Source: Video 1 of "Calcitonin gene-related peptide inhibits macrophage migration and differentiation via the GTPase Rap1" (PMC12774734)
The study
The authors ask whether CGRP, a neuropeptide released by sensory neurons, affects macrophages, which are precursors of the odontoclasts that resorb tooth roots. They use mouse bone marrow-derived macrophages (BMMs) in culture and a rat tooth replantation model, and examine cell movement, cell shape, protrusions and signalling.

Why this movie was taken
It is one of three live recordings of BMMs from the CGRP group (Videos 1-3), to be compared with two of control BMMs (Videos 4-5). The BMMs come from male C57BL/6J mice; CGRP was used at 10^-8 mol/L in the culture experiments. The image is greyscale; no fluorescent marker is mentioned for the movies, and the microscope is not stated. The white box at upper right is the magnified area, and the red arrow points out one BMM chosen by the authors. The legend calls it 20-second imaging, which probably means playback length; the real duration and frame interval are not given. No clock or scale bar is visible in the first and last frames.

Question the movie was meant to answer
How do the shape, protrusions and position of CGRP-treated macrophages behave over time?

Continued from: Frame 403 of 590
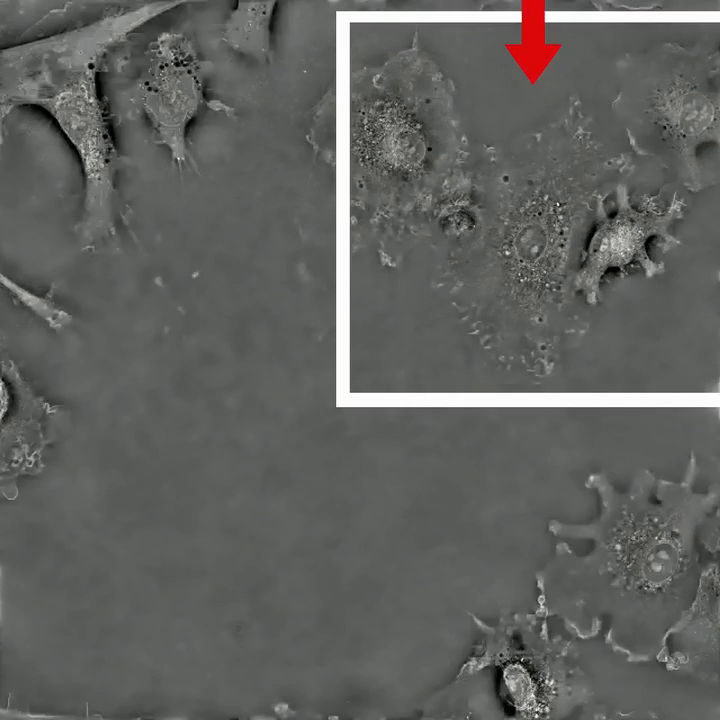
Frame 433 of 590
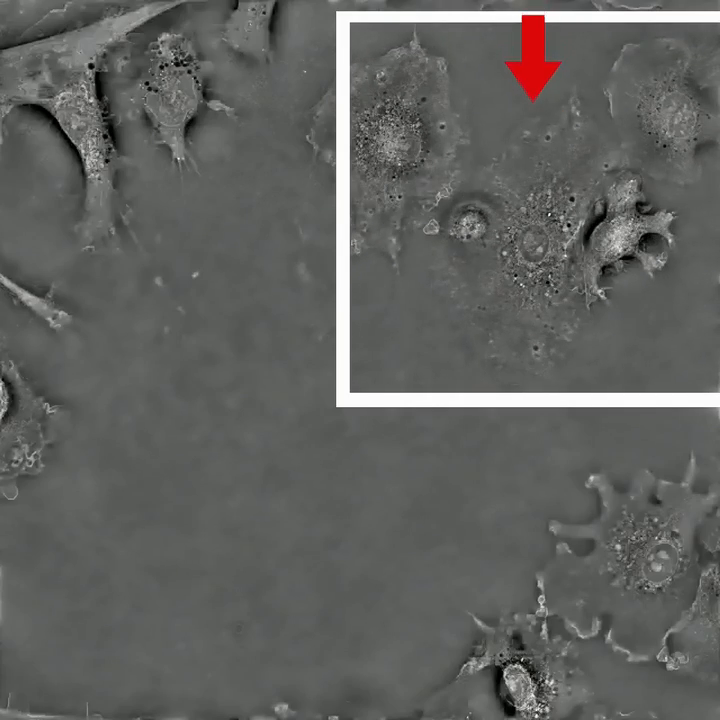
The marked macrophage quiets its edge while staying anchored. After a hold, one step erases most rows of short folds along its lower margin, leaving a faint, flat sheet; Rac-driven ruffling has probably subsided there while adhesions keep the sheet down. Its nucleus barely shifts, and granules and small dark vacuoles still surround it.

The ringed knob beside it is now a compact, granular dome with a dark surround, slightly closer to the marked cell. This weakens my earlier circular-ruffle or cup reading and favours a rounded body, perhaps a small cell, a fragment or a particle being handled, though engulfment is not seen.

The compact neighbour gathers its upper arms into a thick lobe, curls others around a dark, round space and returns a thin, fibrous foot to the marked cell's side, narrowing the gap. The right-hand cell replaces its ruffle remnant with a broad, smooth-edged lamella, as granules crowd its nucleus, and the left-hand cell thins its lower margin to spikes. No fusion is visible.

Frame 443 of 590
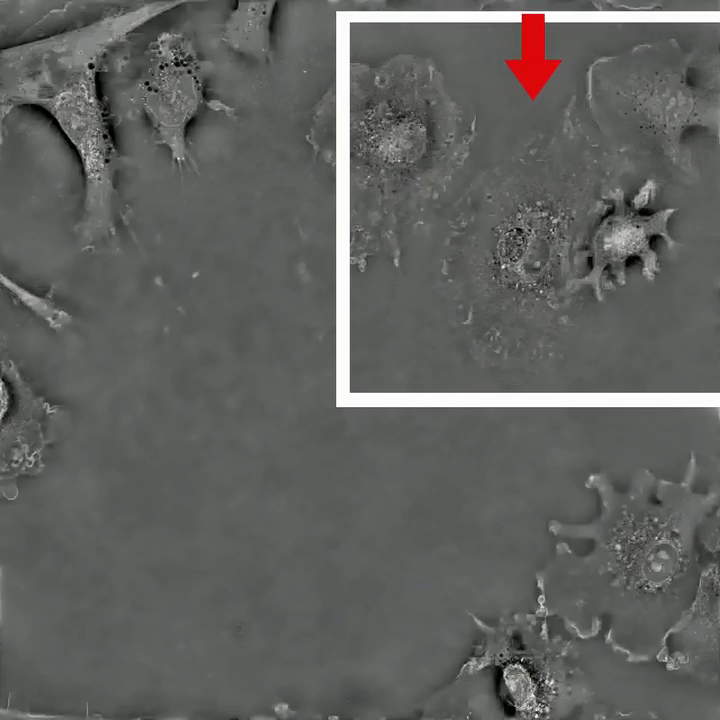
The marked macrophage has probably engulfed the rounded body beside it. After a hold, one step removes the granular dome, and a ringed oval of similar size, packed with dark granules, appears inside the marked cell against its nucleus. This fits phagocytosis: actin closes membrane around the target, then dynein on microtubules draws the phagosome inward. If the body was a dying cell, this would be efferocytosis. The closing cup is not seen, so detachment of the dome, a coincidental large vacuole or fusion bringing in a second nucleus remain possible, but the granular contents differ from the nucleus beside them. Granules now crowd tightly around both, as expected if lysosomes gather to fuse with a phagosome, while the nucleus shifts only slightly.

The compact neighbour contracts into a star of short arms, opening its dark round space, which was therefore probably a gap between arms, and keeps a foot near the marked cell. The right-hand cell advances its lamella toward the marked cell's upper side, and the left-hand cell extends its facing margin.

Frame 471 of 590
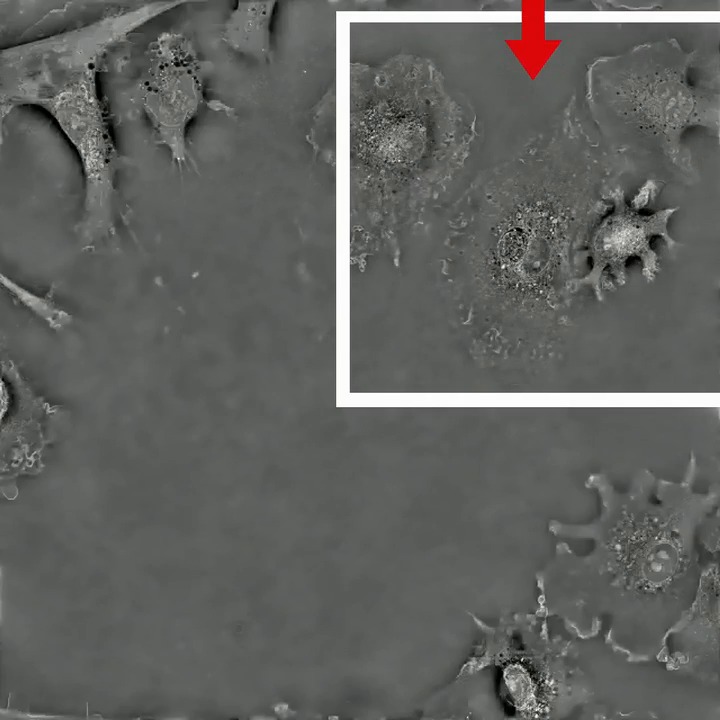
None of the macrophages visibly changes shape or position over this interval. The marked cell keeps its ruffled lower end, the compact neighbour its star of short arms, and the right-hand cell its lamella near the marked cell's upper side. As before, this is probably one held time point, so it says nothing about how long the ringed oval persists.

Compression blur clears, however, and the marked cell's oval now shows a nearly complete rim around coarse dark granules, pressed against a smoother, separately outlined nucleus. That contrast favours a phagosome over a second nucleus brought in by fusion, but the body could still lie on top of the cell rather than inside it. If it is a phagosome, lysosomes should fuse with it and digest its contents, so shrinkage or loss of its granules while it stays beside the nucleus would support uptake.

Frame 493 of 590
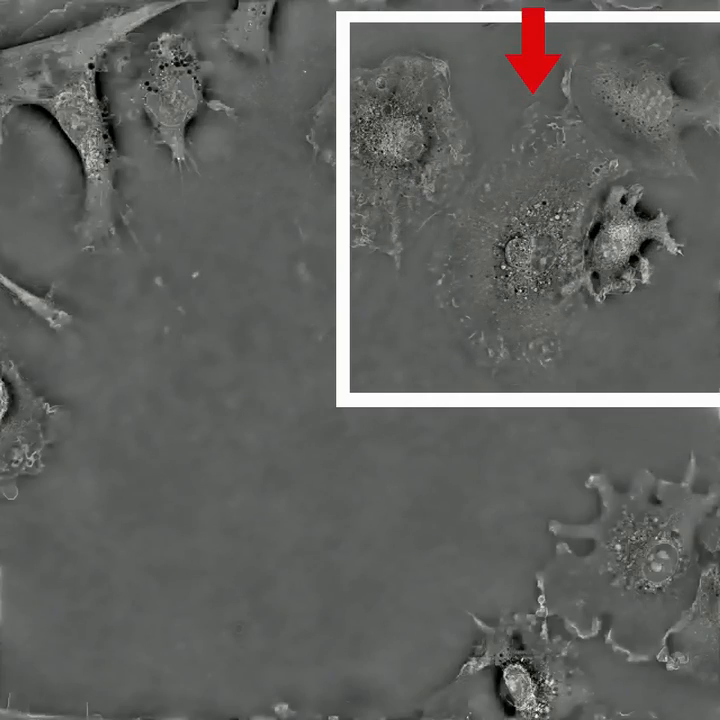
The marked macrophage may be starting to digest what it took in. After a hold, one step leaves the oval beside the nucleus about a quarter smaller in area; its coarse dark granules give way to paler, finer contents, and its rim is clear mainly on the side away from the nucleus. Lysosomal breakdown in a phagosome would do this, as the last note predicted. A focus change could too, however, and the smoother oval now looks more like the nucleus, so a second nucleus remains possible. Bright vesicles spread upward from the granule ring. The upper spike broadens into a folded lobe and a curled ruffle appears above the compact neighbour, while the body stays anchored.

The compact neighbour joins its facing arms into a curved, webbed edge against the marked cell, enclosing dark gaps, and stretches an arm away. The right-hand cell's lamella gives way to a narrow upright fold at the marked cell's upper tip, although its nucleus keeps advancing, and the left-hand cell draws its facing margin back slightly. These approaches did not lead to visible fusion.

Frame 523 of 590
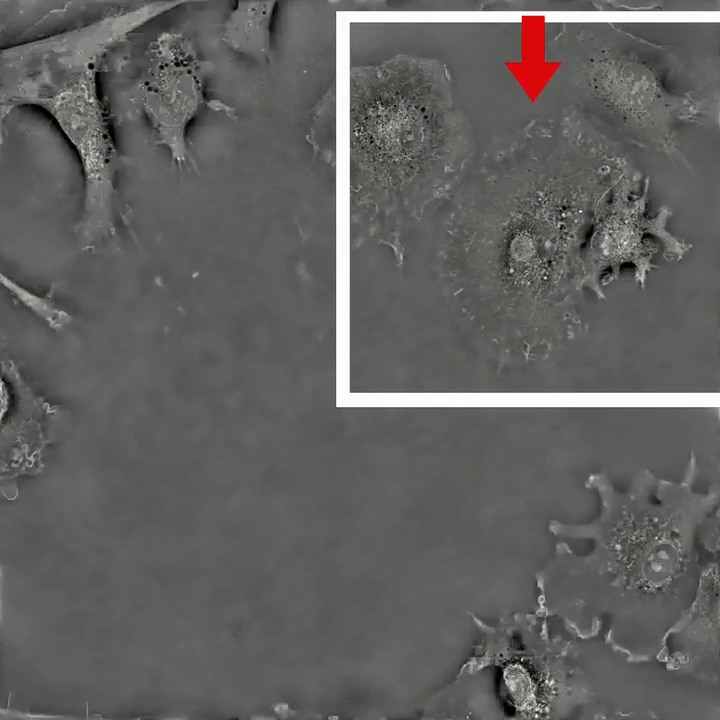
The marked macrophage is probably continuing to break down its engulfed body while it spreads more evenly. In one step, the oval beside the nucleus loses about another fifth of its area and becomes rounder, with fine granular contents, and stays in place. That is the shrinkage expected as lysosomes digest a phagosome's cargo, but a focus change or rotation could also alter its outline, and a body lying on top of the cell is not excluded. The folded upper lobe opens into a broad, rounded margin dotted with short folds, while the lower ruffles largely flatten. Rac-driven protrusion has probably spread around the rim, again without a lasting front or travel.

The compact neighbour loses its webbed edge against the marked cell and flattens into branched arms with curled tips, suggesting relaxed contraction. The right-hand cell loses the narrow fold but keeps travelling, now past the marked cell's upper margin, and leaves thin fibres behind at its lower edge, as a trailing side does. The left-hand cell smooths its facing ruffles as granules and dark vacuoles encircle its nucleus. No fusion is visible.

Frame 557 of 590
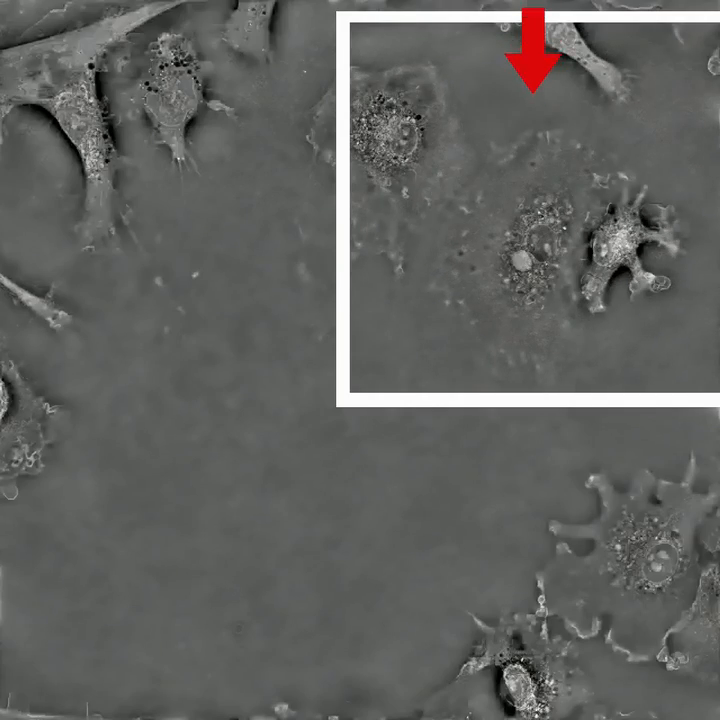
The marked macrophage has probably broken its engulfed body down further. After a hold, one step turns the granular oval into a smooth, dense body about a third smaller in area, in nearly the same place, while the larger nucleus beside it stands out with its internal nucleolus-like spots. This contrast weakens the second-nucleus reading and fits a phagosome whose cargo is being degraded and compacted by lysosomal enzymes, though a shift in focus or a body lying on top is not excluded. Bright vesicles and dark vacuoles around both become sparser, and the rim fades to a thin sheet with few folds, so ruffling has probably subsided without travel.

The compact neighbour thickens and pulls its body into an arch over a stout new leg, with curled tips, suggesting contraction between attached ends. The left-hand cell gathers its granules tightly around a clearer nucleus. The right-hand cell has left its place; an elongated cell now at the upper edge lies farther along its course and is probably the same one, narrowed and moving several times farther than in its earlier steps, but the path is hidden. No fusion is visible.

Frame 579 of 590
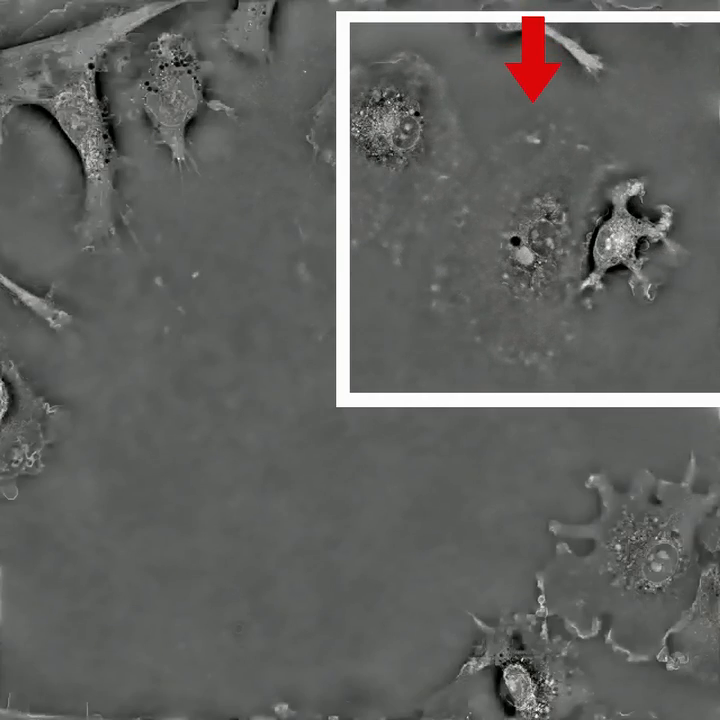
The marked macrophage is probably still processing its engulfed body, which stays beside the nucleus as its shape changes. After a hold, one step leaves the dense body more oval and slightly irregular, with at most slight further shrinkage, and a single large, dark, round vacuole appears against it. This could be a macropinosome delivered to the phagosome, or fluid swelling a compartment as digestion releases solutes; a lipid droplet made from the cargo is less likely, because dense material such as the body itself looks bright here. Fewer granules surround the nucleus, and the thin margin carries only scattered specks, so ruffling remains low and the cell still does not travel.

The compact neighbour replaces its arch and stout leg with a smoother body on slender arms, one reaching toward the marked cell, suggesting contraction while its tips stay attached. The left-hand cell loses most of its dark vacuoles and spreads a smooth, rounded sheet around its packed granules. The elongated cell at the upper edge narrows and draws its end back, consistent with tail retraction as it leaves. No fusion is visible.

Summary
Macrophages push out membrane with branched actin, hold it with adhesions and retract it with myosin, and travel only when one front persists. Here the marked cell kept remodelling its edge while its nucleus ended less than one nuclear length from its start. No clock is shown, so times are frame numbers; the movie consists of 20 images, most held for about 30 frames. The cell spread a lamella by frame 35 and ruffled at shifting sites through frames 83-233. A rosette of folds at frame 233 gave way to vacuoles by 293, probably macropinosomes. Renewed ruffling at frames 373-403 faded by 433. At frame 443 a rounded body beside the cell disappeared and a granular oval of similar size appeared against its nucleus, probably a phagosome. The oval shrank at each of the next three steps, to about 40% of its first area by frame 557, became dense, and had a dark vacuole beside it by 579, as margin ruffling subsided. The compact neighbour repeatedly extended and withdrew arms with little net movement. A right-hand cell, at the box edge by frame 143, moved past the marked cell's upper side and had left its place by 557. No fusion was visible.

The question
This movie answers the question largely for one cell. The marked macrophage, which the legend calls migrating, stayed broad and flat, its protrusions moved around its rim without one lasting (frames 35, 143, 293, 373), and its nucleus wandered no more than about one nuclear length from its start. The compact neighbour alternated between branched arms and a contracted body (frames 185, 293, 523) and also stayed nearby. Only the right-hand cell clearly travelled, about one and a half nuclear lengths between frames 403 and 523. Protrusion was therefore vigorous, but travel varied between cells.

The controls differ. Their marked cells, in Videos 4-5, elongated with a broad front and a thin tail and ended, or left view, about seven and nine nuclear lengths from their starts, if the arrow follows one cell throughout. The marked CGRP cells in Videos 2-3 ended less than one and about three lengths away. This fits CGRP limiting net travel while leaving protrusion active, but these are five cells chosen by the authors, positions are approximate and frame intervals are not given, so it does not prove cause.

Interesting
First, the marked cell may have engulfed and partly digested a body (frames 433-579). This suggests phagocytosis or efferocytosis; I am moderately sure, since the oval shrank stepwise and grew denser, but no cup was seen closing and a body lying on top, or a focus change, is not excluded. CGRP reduced uptake of opsonised particles in a rat alveolar macrophage line (PMC5063294), so uptake here would show only that it is not abolished. Three-dimensional imaging with nuclear, membrane and lysosomal dyes, and pH-sensitive targets with and without CGRP, would test this.

Second, ruffles gave way to vacuoles (frames 185-293), suggesting macropinocytosis that might sample fluid and recycle membrane. I am moderately sure. Fluorescent dextran uptake, with and without EIPA or a PI3K inhibitor, would test it; a neutral-lipid dye would exclude droplets.

Third, the marked cell ruffled without travelling, while a neighbour in the same medium migrated. In pancreatic cancer cells, raised cAMP stops both migration and ruffling through PKA (PMC3898478), so persistent ruffling here argues against simply copying that response; a failure to polarise is a guess, as are unequal receptor levels or adhesion between neighbours. Tracking many cells in both groups, with a live cAMP reporter, a CGRP receptor antagonist and staining for CLR/RAMP1, would test it.

